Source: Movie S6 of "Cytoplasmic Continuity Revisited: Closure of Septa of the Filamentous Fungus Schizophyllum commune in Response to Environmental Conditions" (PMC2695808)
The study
The authors grow the filamentous fungus Schizophyllum commune (strain 4-8) in glass-bottom dishes. Its hyphae are divided into compartments by cross-walls (septa) that contain a central pore. They disrupt one compartment with laser pulses, within 30 µm of a septum, and film the adjacent compartment to assess the state of the septum between them.

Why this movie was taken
It is one of six example movies of this laser assay. It is a single-panel, unstained light-microscope view from a PALM CombiSystem; no fluorescent marker is described, and the blue tint is not a reporter. The coloured squares and the small dot or circle look like software overlays; in the paper's related figure, dots mark the laser position. The scale bar at lower left is not readable, and the frame interval is not given. The medium, any stress treatment, and which septum along the hypha is tested are not stated for this movie.

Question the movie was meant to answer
When a compartment is damaged by the laser, what happens to the contents of the adjacent compartment, and what does this indicate about the septum between them?

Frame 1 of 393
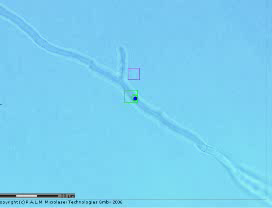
The system is a living hypha of *Schizophyllum commune*, a walled tube divided into compartments by septa, each with a central pore. In this and related basidiomycetes, other work shows that the pore lies in a barrel-shaped swelling, the dolipore, flanked by perforated membranous caps. An open pore lets cytoplasm and organelles pass between compartments; a plugged pore isolates them.

The compartments are normally turgid, because osmotic water uptake presses the plasma membrane against the wall. Puncturing one should therefore drop its pressure abruptly and turn the neighbour into a pressure gauge. If the pore is open and stays open, the neighbour's cytoplasm should be driven toward the wound; if it is already closed, or plugs quickly, those contents should largely stay put.

At this moment the hypha appears intact: its outline is continuous, a short side branch joins the main tube, and no cytoplasm is spilling into the medium. The laser marker lies on the main hypha close to that branch, but nothing shows that a pulse has been fired. Contrast comes only from refraction by wall and cytoplasm, too coarse here to resolve a pore. A distinct cross-line farther along, away from the branch, is possibly a septum, but I can't yet say which septum is being tested or whether it is open.

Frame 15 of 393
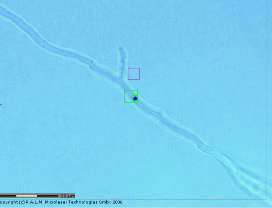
The hypha stays intact and shows no sign of lost pressure. The main tube keeps its width, the side branch keeps its length and its junction, and no cytoplasm leaks into the medium or shifts along the tube toward the laser marker. The slightly crisper walls and faint internal lines fit a small change in focus or image compression rather than a reorganisation of the contents.

This quiet stretch is the assay's baseline: probably no effective pulse has been delivered yet, so the septum has not been challenged. With the compartments on either side presumably at similar pressure, little would drive bulk flow between them, so still contents are compatible with either an open or a plugged pore. Slow streaming of small organelles could also go undetected at this resolution. The cross-line farther along also persists unchanged, which fits a fixed wall structure such as a septum but does not prove it is one.

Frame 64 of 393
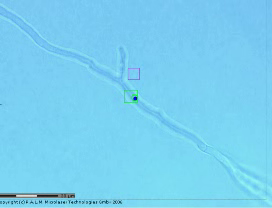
The hypha remains intact and apparently turgid, with no sign that a compartment has been breached. The main tube keeps its width on both sides of the laser marker, the short side branch neither lengthens nor shrinks, and no cytoplasm spills out or surges along the tube. The septum's response therefore remains untested, and this interval only extends the baseline. A stable tube fits sustained turgor, although a stiff wall could hide a small pressure change.

At the cross-line farther along, the boundary looks slightly more rounded, but a small focus shift could explain that, so I wouldn't read it as a septum bulging under unequal pressure. The hypha beyond it looks paler than the stretch near the branch, as it did earlier. That segment may be more vacuolated or hold less cytoplasm, though it may also lie at a different focal depth. If the cross-line is a septum, the contrast would fit two compartments with different contents, but would not show whether the pore is plugged.

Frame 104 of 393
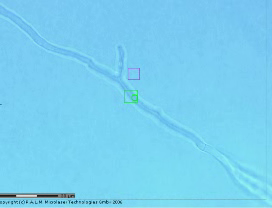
The hypha still holds its contents, with no collapse or outflow to show that a compartment has been breached. The filled laser dot disappears partway through, leaving an open circle. This may mark a step in the pulsing, but the software state alone doesn't show that the wall was hit. Cytoplasm neither surges along the tube nor jets into the medium, so the neighbouring septum still gives no readout.

As the dot disappears, the branch, the main tube, the cross-line and the hyphae beyond it all shift together by about 1 µm, and later partly return. Because near and distant parts move in the same direction, the stage or field probably moved; a local pressure loss should bend or shorten the hypha unevenly. Fine patterning inside the branch changes a little, perhaps through organelle movement or focus. The cross-line now looks straighter than before, which weakens any reading of its earlier rounding as bulging under unequal pressure.

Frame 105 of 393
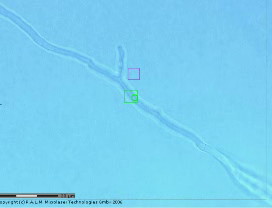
The hypha does not visibly change over this single-frame step, but the step adds no new evidence, because the recording holds each picture for about four frames and this one is still on display. Cytoplasm neither shifts nor escapes in it, and the main tube and side branch keep their width and position, so there is no sign of a breached compartment. A pulse delivered since that picture was taken would not show yet.

The cross-line farther along stays in place and spans the tube from wall to wall, with a small dark spot where it meets one side wall. That geometry strengthens the case that it is a septum anchored to the lateral wall. The fuller-looking cytoplasm on the branch side and the paler segment beyond it also keep their contrast. Without a clear pressure difference, this says nothing yet about whether the pore is open or plugged.

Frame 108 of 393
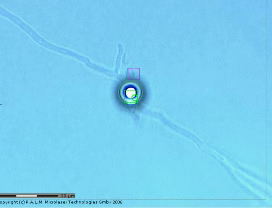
The laser has breached the hypha, and its turgor is venting. From one picture to the next, a round, sharp-edged body about 17 µm across, probably a gas bubble formed by laser heating or plasma, appears over the targeted stretch. Granular plumes beside the branch and on the opposite side of the tube are probably ejected cytoplasm, perhaps with wall fragments. The tube draws back 1–2 µm from the wound on both sides, in opposite directions, as expected when a wall stretched by turgor relaxes.

The contents thin at once, and well beyond the wound. The tube loses about 30% of its contrast between the wound and the presumed septum, about 25% beyond that cross-line and nearly 20% in the distant tube beyond the branch, but much less beside the branch junction. In companion recordings with closed septa, the neighbouring compartment keeps its contrast through the burst, so this favours an open pore here, although a focus jump could add to it. A small refractile body now lies about 12 µm beyond the cross-line; it may have been carried there by flow in the paler segment.

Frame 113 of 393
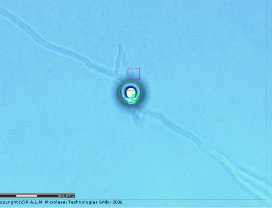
The explosive phase of the wounding has passed, but contents are still moving in the breached hypha. The plumes beside the branch and on the opposite side neither lengthen nor spread noticeably, so the material was probably thrown out in one burst. The round body over the wound shrinks slightly, as expected of a gas bubble dissolving into the medium; it also hides the wound, so leakage there could be missed.

The refractile body beyond the presumed septum moves about 0.7 µm toward the wound, while the walls around it stay put. It is therefore probably an organelle or vacuole carried by flow, and not a focus effect. In the tube beyond the branch, a granular pattern that was almost constant before wounding has changed by the next picture, too much to tell a direction. The tube keeps its width and contrast falls only slightly further. The presumed septum is still visible as a short oblique line, so my earlier "indistinct" overstated its loss. Movement toward the damaged side fits an open pore, but nothing has yet been seen crossing the cross-line.

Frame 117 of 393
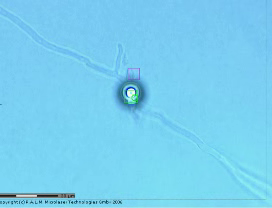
Contents continue to move in the breached hypha while the body over the wound keeps shrinking. Its steady loss of size further supports a gas bubble dissolving into the medium, since a blob of extruded cytoplasm would more likely spread, clump or stay put. As it retreats, a little more of the plume's base shows on the side opposite the branch, but neither plume grows, so no renewed ejection is visible.

The refractile body beyond the presumed septum advances another half micrometre or so toward the wound, whereas the tube walls and side branch hold their positions. The granular pattern beyond the branch is again replaced between pictures, so contents there are probably moving too, although I can't follow single granules. That septum persists as a short oblique line, with no clear bulge toward the damaged side. A closed septum should stop bulk flow in the compartment behind it, so this drift favours an open pore; movement confined to that compartment is still possible.

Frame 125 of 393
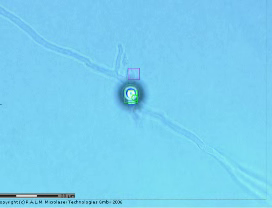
The refractile body beyond the presumed septum moves faster and covers roughly 4 µm toward it, ending about 5 µm short of the cross-line. The walls there do not shift, so the body is being carried inside the tube, probably by cytoplasm still flowing toward the depressurised compartment. The contents of the tube also thin between the wound and the cross-line and between the branch junction and the step beyond it, as they would if cytoplasm kept draining.

The round body over the wound keeps shrinking slowly, as a dissolving gas bubble would, and its retreat exposes slightly more of the tube next to the branch junction. Both plumes keep their reach, so the drained material either moves without granules or remains hidden beneath the bubble. Around the presumed septum, the outline looks a little brighter and rounder, which could be arriving contents, focus or compression. Continued one-way movement makes a closed pore less likely, but the body has not yet reached the cross-line.

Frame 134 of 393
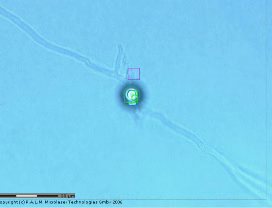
Contents now appear to pass the presumed septum. The refractile body reaches the cross-line, and a small dark grain then lies just on the wound side of it, in line with the same track. If this cross-line is a septum, its pore is open and material from the neighbour is entering the damaged side. The body is faint here, so I can't prove that the grain is the same object. Visible organelles would have to squeeze through, because septal pores in such fungi are only about 50–500 nm wide [PMC7138781].

The tube between the branch junction and the step beyond it thins further, so contents are probably also leaving on that side. At the wound, the presumed gas bubble keeps dissolving. Its edge retreats more on the branch side than on the opposite side, so it is probably held by the torn wall or debris there. That qualifies my earlier description of its shrinkage, but still fits a bubble better than spreading cytoplasm. Neither plume lengthens, so any discharge remains hidden under the bubble or too fine to see.

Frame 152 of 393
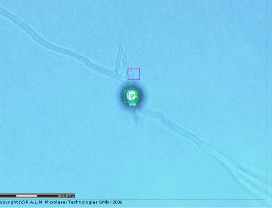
Contents keep flowing toward the wound on the damaged side of the presumed septum. A dark-and-bright edge, on the same track as the body that reached the cross-line, travels about 6 µm farther along the tube toward the breach. Movement continuing across the line fits an open pore and argues against a neighbour that is simply holding its contents.

The presumed gas bubble dissolves slowly, still mainly from its branch side, and uncovers a short stretch of tube between the branch junction and the wound. That stretch shows only thin, pale wall lines, so it has probably lost much of its cytoplasm, although the bubble's halo may also wash out its contrast. The tube beyond the junction looks denser but is thinning too. The step in that tube, where dark nodes face each other on opposite walls, is another possible septum. It lies about 27 µm from the laser mark, against about 41 µm for the cross-line, so it fits the assay's 30 µm limit better.

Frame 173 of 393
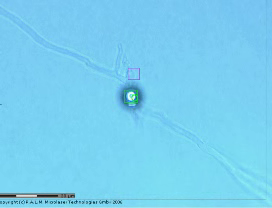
The wounded hypha goes on losing contents. The edge moving inside the tube between the presumed septum and the wound advances about another 7 µm toward the breach, while the walls and the cross-line stay in place. Contrast also falls slightly in the segment beyond the cross-line and in the tube beyond the step, so material is probably leaving both neighbouring stretches. This is slow, sustained movement rather than a leftover of the burst, as expected when a septum stays open after damage.

The presumed gas bubble shrinks only a little more as it dissolves. It uncovers more of the plume's base on the side opposite the branch, where the ejected material appears as a few strands still rooted at the wound. Those strands neither lengthen nor drift away, so they are probably coagulated cytoplasm or torn wall stuck to the hypha rather than a continuing jet. The escaping cytoplasm may be too dilute to see in the medium. The pore itself remains unresolved.

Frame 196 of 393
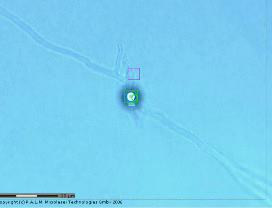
Contents are still running toward the breach. The edge between the presumed septum and the wound speeds up and covers about 12 µm, coming within roughly 15 µm of the laser mark. Its movement is one-way and its path continues the track that began beyond the cross-line, nearly 40 µm back. Flow through an open septum explains this best, since turgid cytoplasm behind the cross-line would push toward the depressurised end.

The segment beyond the cross-line and the distant tube beyond the step both become clearly paler, as they should if their cytoplasm is draining. A slow focus change could also weaken contrast, but it would not carry a body along the tube. The tip of the side branch now looks hollow between its wall lines, so it is probably losing contents too. The presumed gas bubble shrinks only marginally, while the strands at its base stay rooted and keep their length, which further supports stuck debris rather than an active jet.

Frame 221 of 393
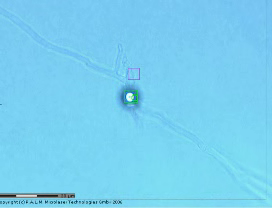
The hypha keeps paling away from the wound, although the moving edge is soon lost near the breach. The tube beyond the step now shows little more than half of its pre-wound contrast, and the segment beyond the presumed septum is similar. The stretch next to the wound on the cross-line side changes little, so it had probably emptied earlier. This order, nearest stretch first and distant tube later, fits drainage toward the wound, though slow defocus could contribute.

The presumed gas bubble's dark rim thins a little while its bright centre creeps sideways relative to the hypha, as if one edge is giving way before the other. A bubble dissolving while snagged on torn wall or coagulated cytoplasm would probably behave this way, though a slow rise or drift in the medium could add to it. Fine strands now show at its branch-side edge as well as on the opposite side. They are probably older debris being uncovered, since the plumes do not lengthen.

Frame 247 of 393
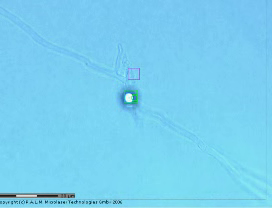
The breached hypha continues to lose density, more slowly than before. The tube beyond the step falls to about half of its pre-wound contrast, and the tube between step and branch junction also pales. Wall lines there stand out as the interior clears, as expected when cytoplasm is replaced by more watery contents. A faint edge between the presumed septum and the wound creeps a few micrometres toward the breach, so some flow persists.

At the step, a dark spot on one wall becomes more prominent while its partner on the opposite wall fades. It may be septal material, a body lodged there, or a wall junction left exposed by the clearing tube. The presumed septum now looks more like a small, closed oval than a single line; focus, or contents gathering at the cross-line, could explain that.

The presumed gas bubble goes on dissolving slowly, and its bright centre keeps creeping to the same side, so it is probably still snagged on torn wall or coagulated cytoplasm. Its retreat exposes more of the tube's end on the branch side, where wall lines run up to the wound.

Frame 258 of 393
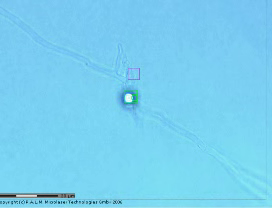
The drainage is levelling off. The contrast of the tube hardly changes over this interval on either side of the wound, having already fallen to about half of its pre-wound value. The contents that could leave quickly have probably gone, or a pore is now narrowing; low pressure and late plugging would look alike here. A faint edge still shifts slightly toward the breach between the presumed septum and the wound.

The rounded outline at the presumed septum remains, with short dark lines within it, and no dense cytoplasm collects behind it. It therefore gives no clear sign of a plug or of a septum bulging under unequal pressure. The dark spot at the step beyond the branch stays on one wall.

At the wound, the presumed gas bubble shrinks marginally, and the strands at its base do not lengthen, as stuck debris would behave.

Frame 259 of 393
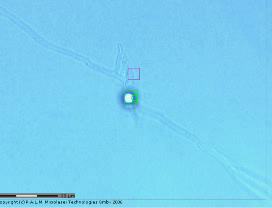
The wounded hypha does not visibly respond over this single-frame step. The main tube and branch keep their position and approximate width, the presumed gas bubble keeps its size, and nothing travels from either side toward the breach.

The tube between the wound and the presumed septum does look smoother and paler, as it might if cytoplasm drained. But the hypha beyond the branch junction, the branch and the ejected strands all soften in the same step, so an image-compression refresh is the likelier cause. Real drainage should move contents along the tube, as it did earlier, and no such movement shows in this step.

Fine internal texture is therefore a weak guide to how full the tube is; the larger loss of contrast since wounding is far bigger than this step and is not explained by it.

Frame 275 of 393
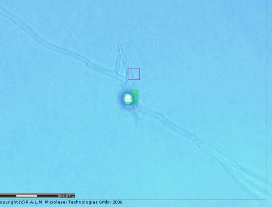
Contents are still creeping toward the wound. A dark feature just on the wound side of the presumed septum moves about 2 µm toward the breach, much more slowly than the body that passed earlier. It may be another organelle or vacuole carried by weak flow. The tube's overall contrast stays near half of its pre-wound value, so little density is now being lost. This fits a draining neighbour whose pressure is nearly spent, or a pore that is closing slowly.

The walls and internal lines that softened at the last step sharpen again gradually across the hypha, with no refilling. This supports my reading that the softening was an image-compression effect.

The presumed gas bubble keeps dissolving: its dark rim and bright centre both shrink, and the centre creeps a little farther in the same direction, as expected if the bubble is still snagged on wound debris. The strands it uncovers do not lengthen, so the bubble's retreat has not revealed a hidden jet.

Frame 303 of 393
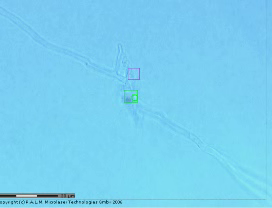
The presumed gas bubble has now dissolved almost completely, its bright centre breaking up and vanishing within a small part of this interval after a long, slow shrinkage. That late acceleration fits a gas bubble, because surface tension raises the internal pressure as the radius falls and drives gas out faster; extruded cytoplasm would not disappear this way. A dark smudge remains, probably coagulated cytoplasm or wall debris, though a last trace of bubble is possible.

The wound is now largely exposed. Thin wall lines from the branch junction run toward it, but I can't follow a continuous, normal tube across the gap, which fits a ruptured compartment. No visible jet or growing plume emerges.

Inside the tube, however, contents still creep toward the breach: the dark feature on the wound side of the presumed septum advances about another 4 µm. Weak outflow could therefore continue without a visible jet. The surrounding tube stays pale, so this looks like the slow end of drainage rather than retention behind a closed pore.

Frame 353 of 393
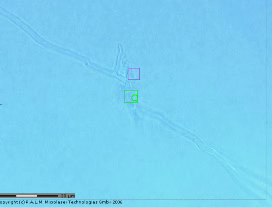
The last of the gas has now left the wound, and movement inside the hypha has slowed greatly. The dark feature between the presumed septum and the wound advances little more than a micrometre and then almost stops, while a fainter one follows behind it. Either the pressure behind is nearly spent or a pore has largely closed. The tube on both sides remains pale and does not refill, so the neighbouring stretches have not recovered their contents.

The dark smudge at the breach darkens slightly, then disappears in a short step early in the interval and does not return. It was therefore probably the bubble's final remnant, not the coagulated cytoplasm or wall debris I favoured last time. The ejected strands stay rooted where they were, so these are the likely debris.

With the breach uncovered, thin wall lines run from the branch junction and fade at the wound, and no normal tube can be followed across it. That supports a compartment torn open rather than merely pierced, although part of the tube may be tilted out of focus. No jet is visible, which is expected once most of the driving pressure is gone.

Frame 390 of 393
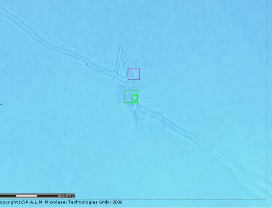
The wounded hypha ends depleted and nearly still. The ejected strands stay rooted at the breach, the broken wall lines still end there, and the tube and branch keep their width. Fine features between the wound and the presumed septum creep a few micrometres toward the breach, so residual flow has not quite stopped, but no large body passes and the tube's contrast no longer falls.

The stretches on both sides have lost about half of their pre-wound contrast or more and have not refilled. The best explanation is that septa beside the damaged compartment were open and let much of the neighbouring cytoplasm drain. In other work, S. commune is reported to close its pores with the septal pore cap [PMC7138781], but this movie resolves no plug. Slow closure or spent pressure could explain the final slowing. The tube doesn't visibly widen again, so there is no sign of turgor rebuilding behind a new seal.

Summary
Septa divide the *Schizophyllum* hypha into turgid compartments joined by pores. An open pore should let a neighbour empty toward a punctured compartment, whereas a closed one should hold its contents. No frame interval is given, so times are frame numbers.

Through frame 105 the hypha stayed intact. By frame 108 the laser had torn it open, throwing out debris and forming what was probably a gas bubble. The tube drew back on both sides and lost contrast at once, even beyond the cross-line, which is probably a septum.

A refractile body about 12 µm beyond the cross-line then moved toward the wound. It reached the line by about frame 134, and the same track continued on the wound side until about frame 200, nearly 40 µm in all. Meanwhile the tube paled on both sides, to about half of its pre-wound contrast by frame 258. Slower features crept the same way up to frame 390. The bubble vanished around frame 303, exposing the break without a visible jet.

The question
The movie favours an open septum that closes slowly, if at all, with substantial loss from the adjacent compartment. Frames 108–196 show contents moving toward the wound and apparently past the cross-line. Frames 104, 152, 258 and 390 show the stretches beyond both candidate septa paling. In companion recordings of septa that were closed or closed quickly, the neighbour keeps almost all of its contrast; in one with slow closure and major spilling, it falls to about half, as here.

Three limits remain. The tested septum is not identified: the step beyond the branch lies about 27 µm from the laser mark, and the cross-line about 41 µm. Focus may account for part of the paling, though not for the moving body. The late slowing could be pore closure or spent pressure.

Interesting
1. The body slows little, if at all, at the cross-line and moves faster near the wound. If the line is a septum, its pore passes or deforms organelles under bulk flow. Confidence is moderate, because the body is faint at the crossing. Labelled vacuoles and septa, filmed at high speed, would test this.

2. The tube retracts 1–2 µm from the wound in opposite directions at frame 108. The wall probably recoils as turgor-generated tension is released, though the blast could push it. Confidence is moderate, since distant hyphae do not move. Filming at different medium osmolarities would test whether recoil scales with turgor.

3. A dark spot at the step beyond the branch is present before wounding but grows more prominent between frames 210 and 258, as the tube clears. It may be septal material or a body lodged at a pore during slow closure. Confidence is low, since clearing or focus alone could expose it. A wall stain with a fluorescent septal-pore-cap protein would show whether a septum and plug are there.

